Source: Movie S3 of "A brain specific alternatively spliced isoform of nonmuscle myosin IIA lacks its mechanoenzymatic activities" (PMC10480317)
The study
The authors describe a form of human nonmuscle myosin IIA, called IIA2, with 21 extra amino acids in loop 2 of the motor domain, near the actin-binding region. They make the inserted (IIA2) and non-inserted (IIA0) proteins in Sf9 insect cells and compare their biochemical properties.

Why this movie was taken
It is part of an in vitro motility (actin-gliding) assay; there are no cells in view. Purified HMM IIA2, a heavy meromyosin-like fragment without the filament-forming tail region, is fixed to a nitrocellulose-coated coverslip and treated with myosin light chain kinase to phosphorylate its regulatory light chains. Actin filaments labelled with rhodamine-phalloidin (red) are added in buffer with 1 mM ATP at 30 °C. The myosin itself is not labelled. Single panel, total internal reflection fluorescence microscopy, 100× objective. The printed clock runs from 00:00 to 00:50, read here as minutes:seconds; the methods give image intervals of 1 or 5 s. Scale bar 10 µm. Companion movies show HMM IIA0, the full-length proteins and mixtures.

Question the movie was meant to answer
How do actin filaments behave over time on a surface coated with phosphorylated HMM IIA2 in the presence of ATP?

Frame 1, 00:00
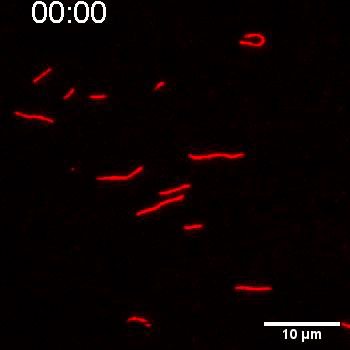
Each rhodamine-phalloidin-stabilised actin filament here lies over a lawn of unlabelled HMM IIA2: two-headed myosin fragments that cannot assemble into filaments and are fixed to the coverslip. Normally, light-chain phosphorylation releases the heads from autoinhibition. Each head then binds actin, releases phosphate and ADP as it swings its lever arm, and detaches when it binds fresh ATP. Because the motors are anchored, their strokes should push actin along with its pointed end leading. Noninserted IIA is known from other work to move actin slowly, at roughly 0.1–0.3 µm/s (PMC3724804, PMC3535348). The IIA2 insert lies in loop 2, which makes early electrostatic contact with actin and can influence ATPase activation. The equivalent insert in another isoform, IIB2, is reported to abolish actin-activated ATPase and motor activity (PMC3535348). So the test is whether the IIA2 heads can bind actin and also cycle productively.

At time zero, about a dozen filaments, from about 1.5 to 7 µm long, and one actin speck too small to resolve are held close enough to the surface to be sharp, so the heads probably tether them. One filament is folded into a hairpin less than 1 µm in radius; actin is too stiff to hold that bend easily unless it is pinned, and earlier pushing against a stuck point could have made it. A single frame cannot separate gliding from static binding.

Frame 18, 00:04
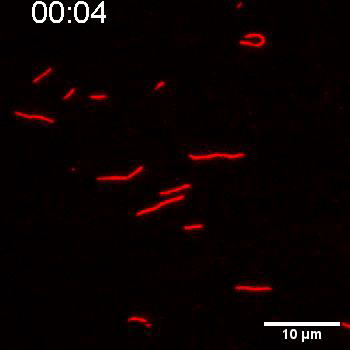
The HMM IIA2 surface is holding actin without visibly moving it. At the typical IIA0 speed of 0.1–0.3 µm/s, each filament should have advanced about 0.4–1.2 µm in these 4 s, yet the ends and kinks of filaments of every length stay in place to within roughly 0.1 µm, limiting any gliding to a few hundredths of a µm/s. The filament ends do not visibly swing either, and the hairpin keeps its strained bend, so attachments probably lie all along each filament.

The surface can also capture actin: at about 2 s a filament roughly 1 µm long appears near the hairpin, probably landing from solution, and then stays put.

With 1 mM ATP, rigor heads should detach quickly. The lasting grip could come from the loop 2 insert strengthening weak, electrostatic binding, from very slow cycling, or from inactive heads acting as anchors. This movie alone cannot separate these, and 4 s is too short to exclude very slow movement.

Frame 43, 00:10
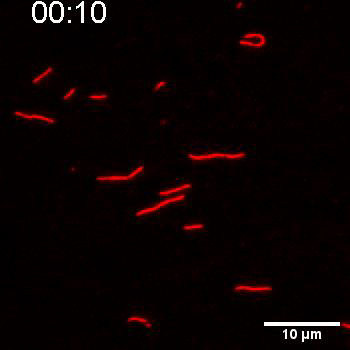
The HMM IIA2 lawn keeps holding actin without transporting it. Over these 6 s a filament moving at typical IIA0 speed would have travelled about 0.6–1.8 µm, yet the ends and kinks of every filament stay put to within about 0.1 µm. Counting from time zero, that lowers the ceiling on steady gliding to roughly 0.01 µm/s.

The grip is not perfectly rigid: around 5–6 s one end of a straight filament flexes sideways by about 0.07 µm and keeps the slight new bend, so perhaps one attachment near that end was exchanged. No filament detaches, slides back and forth along its own axis, or breaks, so attachments probably outlast or overlap one another along even the shortest filaments. In other gliding assays, active heads pulling against inactive anchors often make filaments buckle, wriggle or sever. No such vigorous motion appears here, which makes a mixture of strongly driving heads and dead anchors less likely. Very slow cycling, unusually persistent actin binding, or heads that are mostly inactive all remain possible.

A faint speck near one short filament appears only at 10 s; it may be a tiny actin fragment touching down, but its binding is unproven.

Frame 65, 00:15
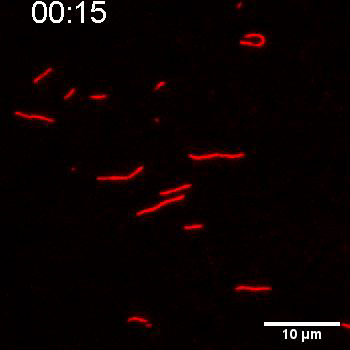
The HMM IIA2 surface can still capture actin from solution, but it does not visibly transport what it holds. The faint speck seen at 10 s is gone at 11 s. A somewhat brighter speck then appears about 0.8 µm away at 12 s and keeps that position through 15 s. This is probably a tiny actin fragment that touched down, diffused off and was caught on its second contact, though two separate fragments would look the same. A jump followed by rest points to diffusion and capture, not gliding. The 10 s contact was therefore at most brief, while the later one has lasted at least 3 s.

The established filaments and the strained hairpin stay put to within about 0.1 µm, so over 15 s any steady gliding is below roughly 0.01 µm/s, at least ten times slower than typical IIA0. The lowest curved filament has a dim stretch near one end that was already there at time zero and has not widened, so it gives no evidence of severing.

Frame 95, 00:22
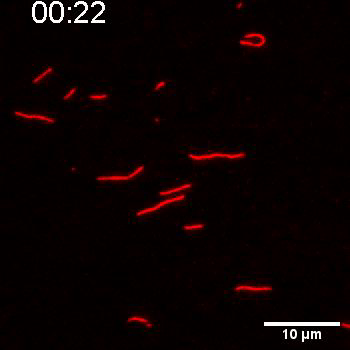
The HMM IIA2 lawn still grips actin without transporting it. Over these 7 s, typical IIA0 gliding would have carried a filament about 0.7–2.1 µm, but every filament keeps its ends, kinks and length to within about 0.1 µm. Counted from time zero, steady gliding is now limited to roughly 0.005 µm/s.

The tiny actin fragment caught at about 12 s is informative because it has stayed put for some 10 s, and another unresolved speck has stayed since time zero, for 22 s. Such fragments are too short to resolve, so probably only a few heads can reach each, and rapidly detaching low-duty heads should tend to lose them. Their retention favours long-lived or quickly renewed attachments. In another myosin, class IX, a basic loop 2 insert does act as an electrostatic actin tether (PMC3887004), but inactive heads or actin sticking directly to the coated glass could also hold the fragments here.

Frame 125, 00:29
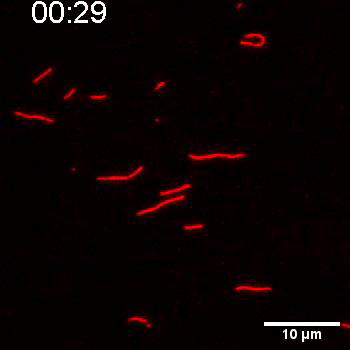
The HMM IIA2 lawn continues to hold actin without moving it. Over these 7 s every filament keeps its position, length and bends to within about 0.1 µm, the hairpin stays strained, and the tiny fragment caught at about 12 s has now been held for some 17 s. No filament lands, leaves or breaks.

The time elapsed since the start, 29 s, limits steady gliding to roughly 0.003–0.004 µm/s, tens of times slower than typical IIA0. That limit has a mechanical meaning. If each stroke moves actin about 5–10 nm, as for other myosin IIs, and attached heads set the speed, a productive head would have to stay bound for roughly 1.5–3 s, against some tens of milliseconds at IIA0 speeds. So the heads either hold actin far longer per cycle, bind without completing a productive stroke, or are outnumbered by inactive heads. The static filaments cannot tell these apart; ATPase and ADP-release measurements could help.

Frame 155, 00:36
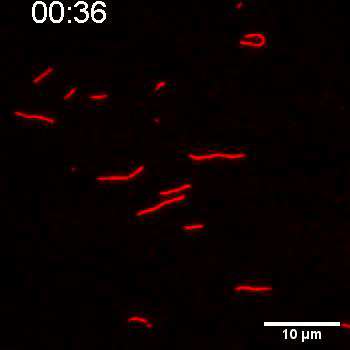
The HMM IIA2 lawn still holds its actin without transporting it: from 29 to 36 s no filament shifts, lands, leaves or breaks. Both the hairpin and the fragment caught at about 12 s, now held for some 24 s, stay where they were. Over the 36 s since the start, any steady gliding must be below about 0.003 µm/s.

This persistence bears on one explanation not yet considered, incomplete light-chain phosphorylation. In most smooth and nonmuscle myosin IIs, unphosphorylated heads are switched off and bind actin weakly in ATP, so a mostly switched-off lawn should let filaments diffuse along their axes or drift away. Neither happens, so poor phosphorylation alone is an unlikely cause. Phosphorylation may also matter less than usual here: the loop 2-inserted isoforms IIB2 and IIC2 are both reported to escape this control, IIB2 as an inactive motor and IIC2 as a constantly active one (PMC3535348). Slowly cycling or strongly binding heads, damaged heads that ATP cannot release, and direct sticking to the surface all remain possible.

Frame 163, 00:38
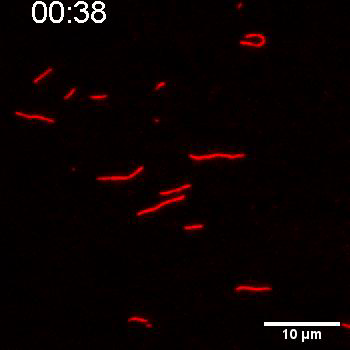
The HMM IIA2 lawn still holds its actin without moving it. Over these 2 s typical IIA0 gliding would carry a filament only about 0.2–0.6 µm, but no end, kink or bend shifts even by about 0.1 µm. The fragment caught at about 12 s has now been held for some 26 s.

One trivial cause of such a grip would be loss of ATP, which leaves heads locked in rigor. Filaments that were static from the first frame do not exclude it, because the clock need not start when ATP was added. Depletion is still unlikely, because a single layer of slow motors should probably take far longer than an assay to consume 1 mM ATP. In the companion movie of HMM IIA0, filaments glide at about 0.2 µm/s, so if the buffer was the same, the assay conditions themselves support motility.

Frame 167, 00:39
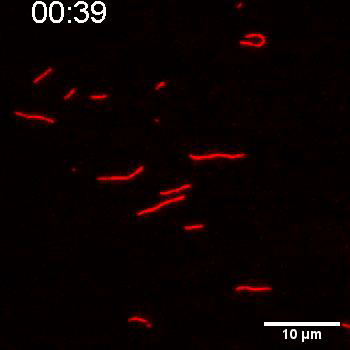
The HMM IIA2 lawn still holds its actin without visibly moving it. One second is a weak test on its own, since typical IIA0 gliding would cover only about 0.1–0.3 µm, but no filament end, bend or faint fragment shifts by even about 0.1 µm. Over the 39 s since the start, steady gliding stays below roughly 0.003 µm/s.

The arrangement of the filaments also rules out a hidden cause of this stillness. They lie in several directions, and each would glide along its own axis, so a drift of the stage could not cancel the movement of all of them at once. The two neighbouring, nearly parallel filaments keep their ends in register, so neither slides past the other. The lack of transport therefore probably reflects the actin–surface attachment itself, though it still does not separate slow or strongly binding IIA2 heads from inactive ones.

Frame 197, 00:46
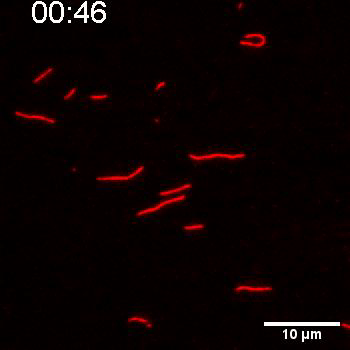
The HMM IIA2 lawn still holds its actin without transporting it, but one attachment visibly gives. Between 39 and 40 s the filament about 1 µm long near the hairpin, caught at 2 s, turns by roughly 14° within one second; its centre shifts by about 0.1 µm, and it then keeps the new angle through 46 s. Its neighbour, the hairpin, makes no such jump. The filament probably swivelled about an attachment that held while another let go and re-formed. This is local rearrangement, not gliding, and it suggests that at least some attachments are reversible; thermal swivelling, slow head release or a small tug by a head would look alike.

No filament lands, leaves or breaks, and the fragment caught at about 12 s has now been held for some 34 s. Over the 46 s since the start, steady gliding must be below roughly 0.002 µm/s. Filaments from about 1.5 µm upward keep their orientation, whereas one held at a single flexible point would swivel freely, so each probably has at least two attachments. From the known stiffness of phalloidin-stabilised actin, a free end longer than about 1 µm should flicker or blur by more than 0.1 µm. No end visibly does so, so the outermost attachment probably lies within about 1 µm of each tip.

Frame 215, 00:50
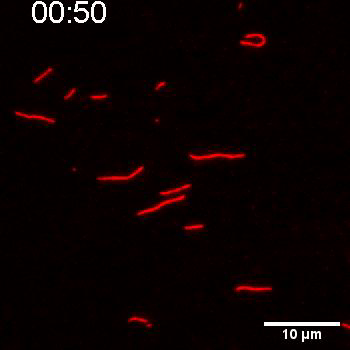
The HMM IIA2 lawn ends the recording as it began, gripping actin without visibly transporting it. No filament shifts by even about 0.1 µm in these 4 s, the hairpin keeps its bend, and the short filament that swivelled at about 40 s holds its new angle. Steady gliding over 50 s is therefore below roughly 0.002 µm/s.

Retention is now informative too. About a dozen filaments watched for 50 s give some 600 filament-seconds without a detachment, so if all are held alike, mean residence probably exceeds about 200 s. The fragment caught at about 12 s has stayed for some 38 s, and the speck present at time zero for all 50 s.

Because HMM lacks the filament-forming tail, myosin filament assembly cannot explain the stillness; the cause lies in the heads or in how they or actin attach to the surface. If IIA2 heads genuinely bind actin strongly, they should brake IIA0 in mixtures. Inactive, ATP-resistant heads could do likewise, so solution kinetics are still needed.

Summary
Surface-anchored HMM IIA2 heads should bind actin, swing their lever arms and let go on binding ATP, pushing filaments along. Here the surface held actin throughout without visible transport. About a dozen filaments, about 1.5–7 µm long, including a tightly bent hairpin, and one unresolved speck were already attached at 00:00. A filament about 1 µm long landed at about 2 s. A tiny fragment touched down briefly at 10 s, and it or another was caught about 0.8 µm away at 12 s and kept to the end. No filament glided, detached or broke. The clearest later change was local: at about 40 s the filament that had landed at 2 s swivelled by roughly 14° and stayed at its new angle.

A shift of about 0.1 µm between the first and last frames is shared by filaments lying in different directions, so it is probably stage drift. What remains is about 0.06 µm or less, so steady gliding was below about 0.002 µm/s, around a hundredfold slower than HMM IIA0 filaments in the companion movie (about 0.2 µm/s). The surface captures and grips actin; the movie cannot show whether the heads cycle slowly, bind unusually strongly or are inactive.

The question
On this phosphorylated HMM IIA2 surface with ATP, actin filaments bind and remain bound, but do not visibly glide over 50 s. The movie answers the behavioural question clearly for this field: apart from small local bends and the one swivel, filaments keep the same positions and lengths at 00:00, 00:15, 00:29, 00:39 and 00:50, and the actin that landed by 00:15 is still there at the end. It answers the mechanism only partly. Lasting retention argues against weakly binding, switched-off heads, but slow cycling, strong actin binding, ATP-resistant damaged heads or direct sticking to the surface would look alike. A precedent exists: the loop 2-inserted IIB2 is reported to lack actin-activated ATPase and motor activity (PMC3535348). Movement below the limit cannot be excluded.

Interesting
The hairpin holds a radius of about 0.6 µm for 50 s. From the known stiffness of phalloidin-actin, that stores roughly 40 kT, so several attachments probably resist its recoil. I am sure it persists, but not what made it. Raising salt or ATP should release it if electrostatic or nucleotide-sensitive head binding holds it; salt does weaken the loop 2 tether of myosin IX (PMC3887004).

Capture appears one-sided: the filament landing at 2 s and the fragment caught at 12 s both stay, and only the 10 s contact may have been lost. This could mean slow detachment even with few heads. Confidence is moderate, because events are few. Counting landings and residence times at different head densities, and on surfaces without myosin, would test it.

The swivel at 40 s, and the end of one straight filament that flexes by about 0.07 µm at 5–6 s and by about 0.1 µm by the end, suggest that some attachments renew locally. Confidence is moderate for the swivel, which is abrupt and lasting, and low for the bend and for the cause of either. In the companion 1:1 HMM mixture filaments only creep and bend slightly, as expected if IIA2 heads brake IIA0 heads, though inactive heads would brake too. Longer recordings with sub-pixel tracking, with and without ATP, could decide.

